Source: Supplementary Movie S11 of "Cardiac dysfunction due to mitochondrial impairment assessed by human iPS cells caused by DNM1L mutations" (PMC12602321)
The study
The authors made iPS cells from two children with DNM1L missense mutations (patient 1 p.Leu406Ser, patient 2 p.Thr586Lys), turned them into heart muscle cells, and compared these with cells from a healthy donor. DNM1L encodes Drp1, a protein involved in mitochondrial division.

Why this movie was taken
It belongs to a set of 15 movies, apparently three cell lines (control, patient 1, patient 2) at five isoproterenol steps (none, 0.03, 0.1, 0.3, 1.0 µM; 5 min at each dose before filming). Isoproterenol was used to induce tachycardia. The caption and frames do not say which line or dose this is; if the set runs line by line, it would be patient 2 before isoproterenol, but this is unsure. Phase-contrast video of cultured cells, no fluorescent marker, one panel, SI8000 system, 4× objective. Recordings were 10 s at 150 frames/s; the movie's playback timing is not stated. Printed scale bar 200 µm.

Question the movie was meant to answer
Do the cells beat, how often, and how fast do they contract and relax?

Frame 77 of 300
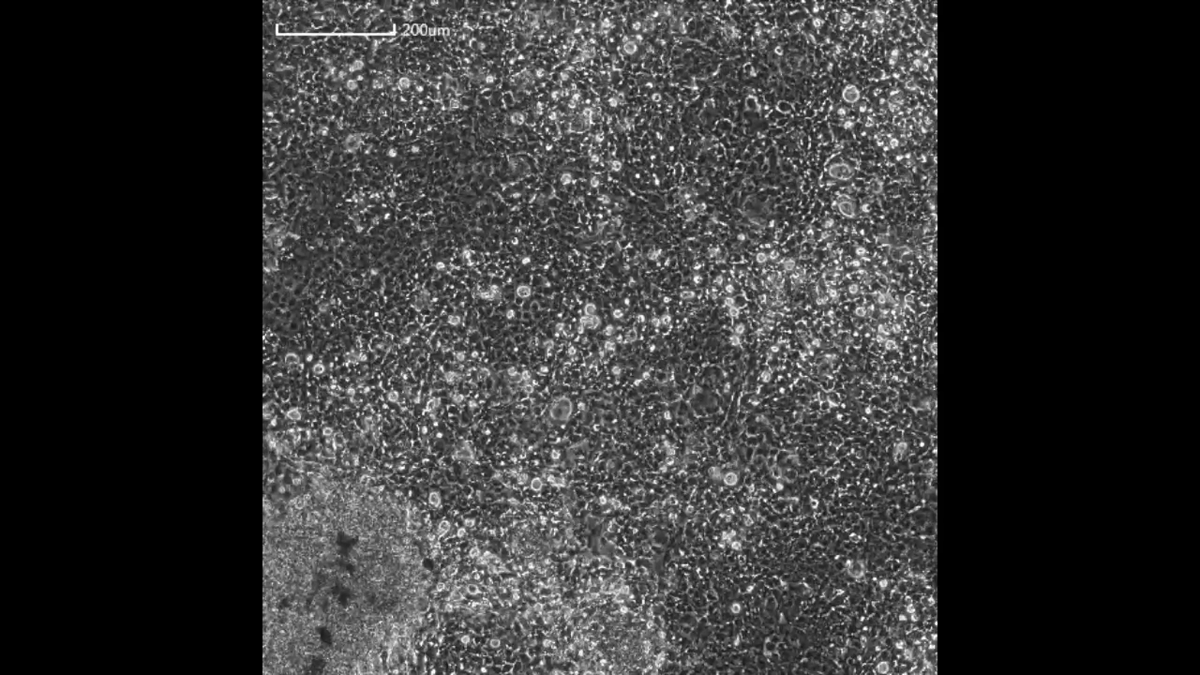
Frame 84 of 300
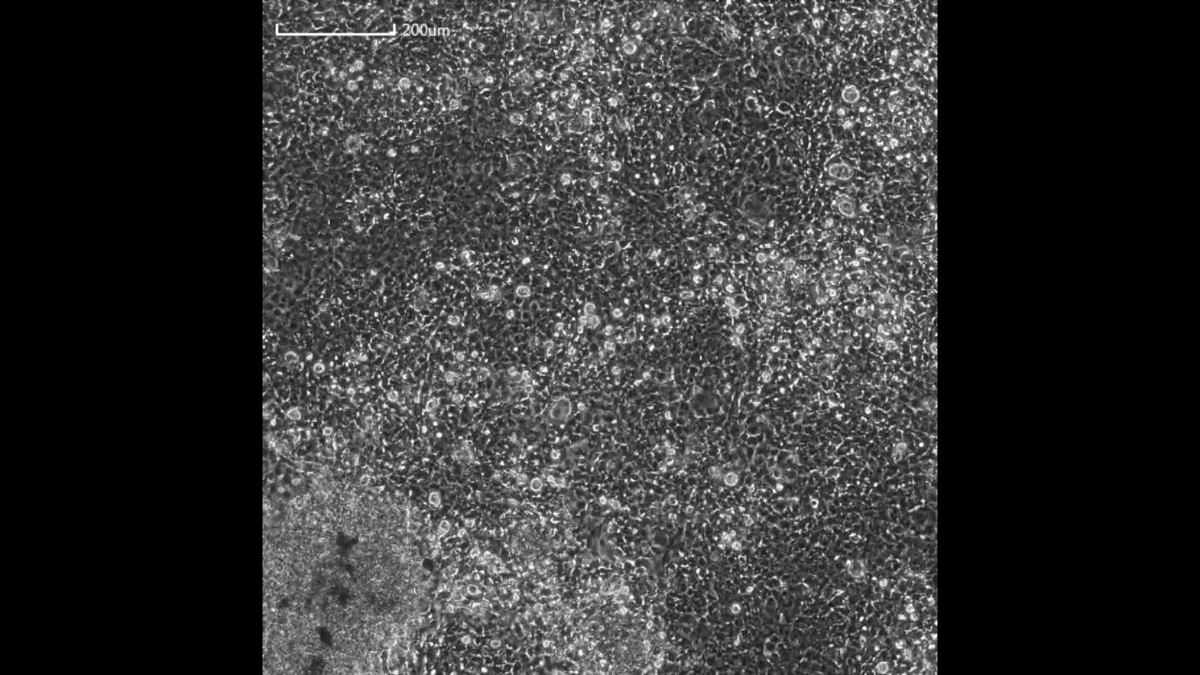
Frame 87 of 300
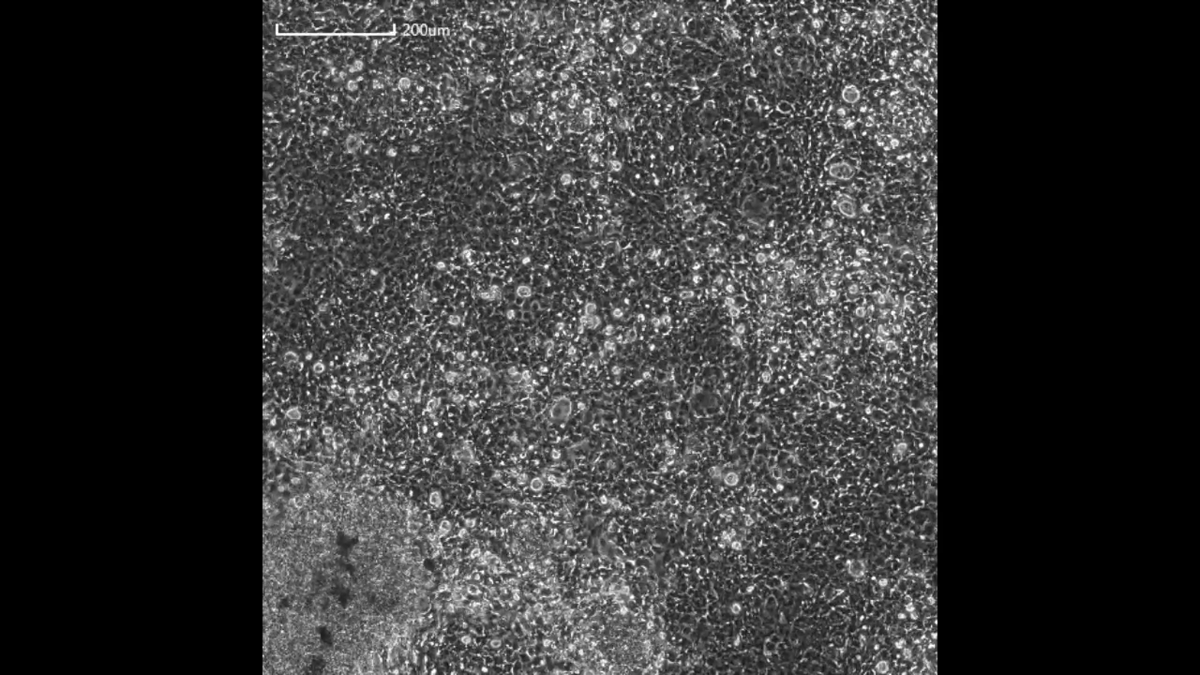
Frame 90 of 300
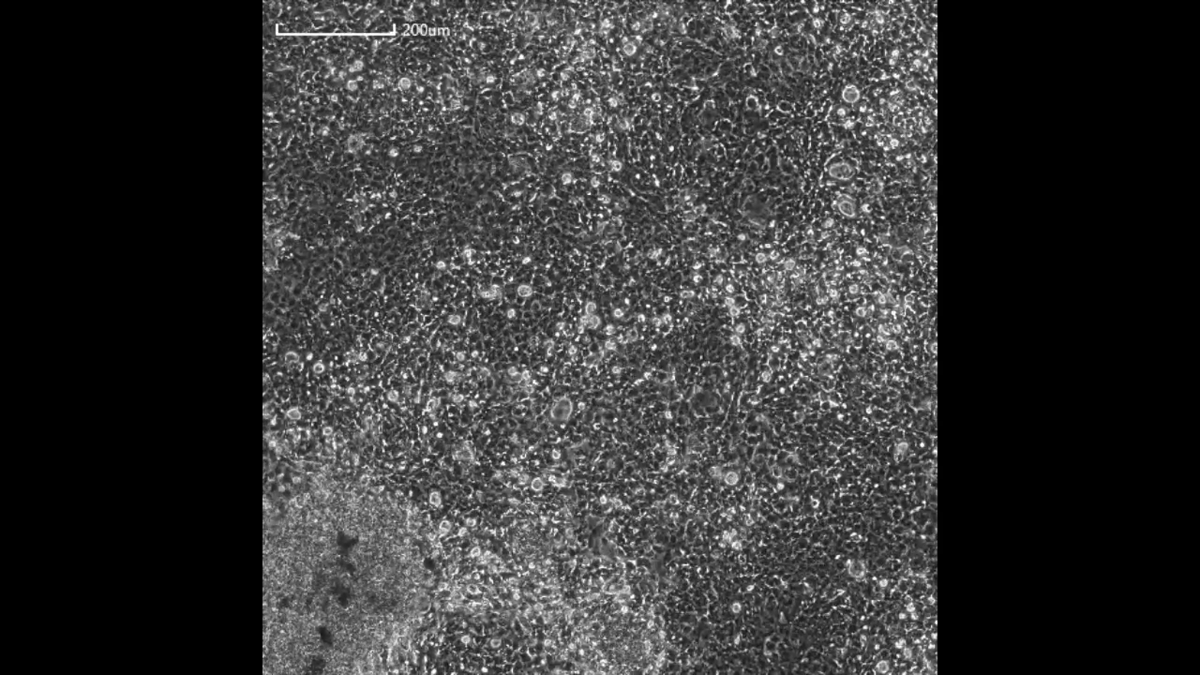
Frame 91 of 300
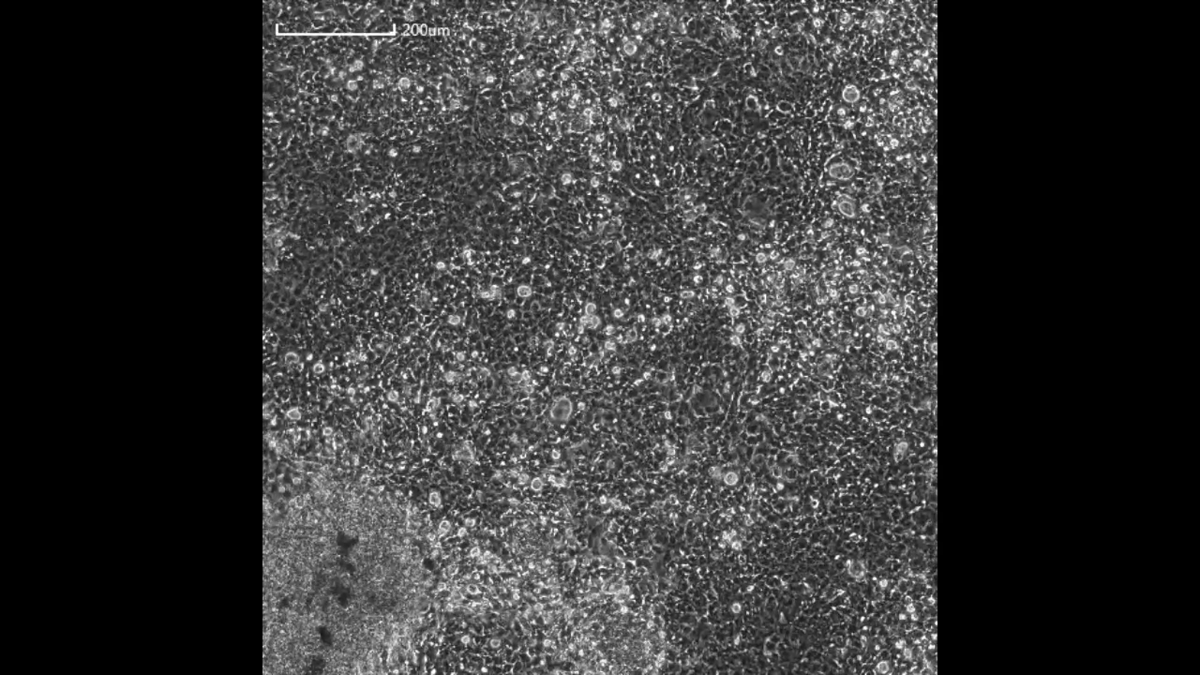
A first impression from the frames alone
One region moves outward, back through rest and then inward within a single twitch. In the second beat this muscle moves about 1 µm away from the middle of the field by frame 84, crosses its resting position by about 87, and is drawn 1–3 µm inward by 89. The sequence recurs at 182–191 and 284–292. A uniformly timed twitch on an elastic bed should go out and back along one path. Conduction at the speed reported for similar sheets would cross the field in milliseconds, so it does not easily explain a swing seven frames after onset. Two mechanisms compete: neighbours develop force later, or tissue pulling outward beyond the field lets go early, so that muscle still contracting snatches this region inward. The second is a guess, but it resembles the post-systolic motion of unevenly relaxing heart wall, and would mean that part of the apparent contraction peak is really regional relaxation.

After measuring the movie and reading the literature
Heart-cell sheet swings both ways each beat
In one sheet of heart cells, probably from patient 2, a region of muscle is drawn first one way and then, about a fifth of a second later, the other way past its resting place in all four filmed beats, while neighbouring patches shorten at different times; why they do so was not measured.

The cause was not tested: there is no calcium, voltage, force, wider field or original 150 frames/s data. What is seen is motion.

In 4 of 4 beats the muscle far above the granular patch does not go out and back along one path. In beat 2 it is pulled about 1.2 µm left by frame 83, passes rest at 86-87, and is drawn about 1.9 µm to the upper right at 89. Tracking recovers an imposed sub-pixel shift, beats 2 and 3 give nearly the same fields, and filter and block size do not matter.

The reversal is less widespread than it looks. Opposed blocks fall from 115 to 43 of 360 when whole-field motion is removed, so shared translation contributes; the named region still reverses. Strain, which ignores translation, is out of phase at hand-picked spots: marginal ones shorten about 2% at 83-85, two interior ones peak at 89-90, another is stretched until 88. One early spot shortens again late and one late spot starts early, so a simple relay does not fit everywhere.

Regional mechanical imbalance is the best account. Whether partners let go early or the interior builds force late is open. Conduction is an unlikely cause given published speeds, but was not measured.

S12, S13 and S15, from the same culture, also show reversed blocks (16-34%, against 31-40% here), though after median subtraction S11 is no higher than they are. S1, presumed control, has none in 3 of 3 beats, and S6, presumed patient 1, has 8-10%. One field per line cannot assign this to the mutation.

The paper reports rate and maximum speeds only. The kind of behaviour is known: PMC9299844 showed regional multi-peaked contraction on rigid plastic with uniform voltage, unaltered by isoprenaline and reduced by detachment.

What is left as new is small. On the rising side of the second speed peak, 83-92% of motion is away from rest in 3 of 3 beats measured, against 0-3% in S1. But the highest speed in that peak is the return to rest in 2 of 3 beats, a near tie in the third, and Fig. S5 marks the later crest. So I do not claim that the published relaxation speeds are biased, only that a two-part peak like this should be checked for direction.

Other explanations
(1) Later force build-up in the interior without electrical delay: for, (500,160) hardly shortens until 88; against, (650,240) shortens from 84. About 30%; not separable here. (2) Conduction delay: region means start at 82-83, the lower right about one frame later; onset was not mapped block by block and conduction was not measured. Published sheets conduct near 0.2 m/s (PMC7511828), about 6 ms for 1.1 mm. About 7%. (3) Pull from beyond the frame: for, median translation of about 0.7 µm at 89, and opposed blocks fall from 115 to 43 on subtraction; against as sole cause, strain is out of phase inside the field. Contributory about 50%, sole about 10%. (4) Stage, camera or compression artefact: for, frozen rest frames and moving dark spots in the patch, so no fixed reference was found; against, non-uniform field, beats agree at r about 0.99, survives subtraction in the named region, absent in S1. About 2%. (5) Focus or tilt read as shift: not directly tested; match quality stays about 0.93. About 3%. (6) Effect of the DNM1L mutation: untestable with one field per line. About 10%, not exclusive of the others.

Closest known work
Nearest: PMC9299844 (opened). Same: hiPSC-CM sheets on rigid plastic in which some areas contract twice beside areas that contract once, the same every beat, with uniform voltage and no change in complexity with isoprenaline; modelled as neighbours shortening and stretching each other. Differs: counts peaks; in the passages read I found no reversal of direction through rest, nor its effect on a relaxation-speed peak; other cell lines. PMC7511828 (opened): same SI8000 analysis; contraction from multiple sites despite one-way excitation, central relaxation, suggested passive stretch, direction set by pacing site, fast and slow relaxation; no path reversal in the parts read. PMC5583397 (opened): convergence maps separate active centres from passive tissue, with delayed phases between centres. PMC13574337 (abstract opening only): sarcomere heterogeneity and substrate stiffness. PMC9409501 (not opened): post-systolic shortening in the heart, analogy only. Left as new: the signed path through rest in this culture and where it falls in the second speed peak.

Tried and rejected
Tracking noise (beats 2 and 3 agree at r about 0.99). Stage or camera drift as the whole account (the named region still reverses after median subtraction, and strain is out of phase), although shared translation explains much of the field-wide block count. One S1 beat gave 73-83% reversed blocks; its reference frame (102) was already in motion, so it is invalid, and three beats with resting references gave 0%. Dark spots in the granular patch as a fixed reference: they move with the beat, so they cannot serve. The reader's claim that part of the contraction peak is regional relaxation was not shown. My own earlier stronger claim, that maximum relaxation speed is overstated, is withdrawn, because the highest second-lobe speed is toward rest in 2 of 3 beats.

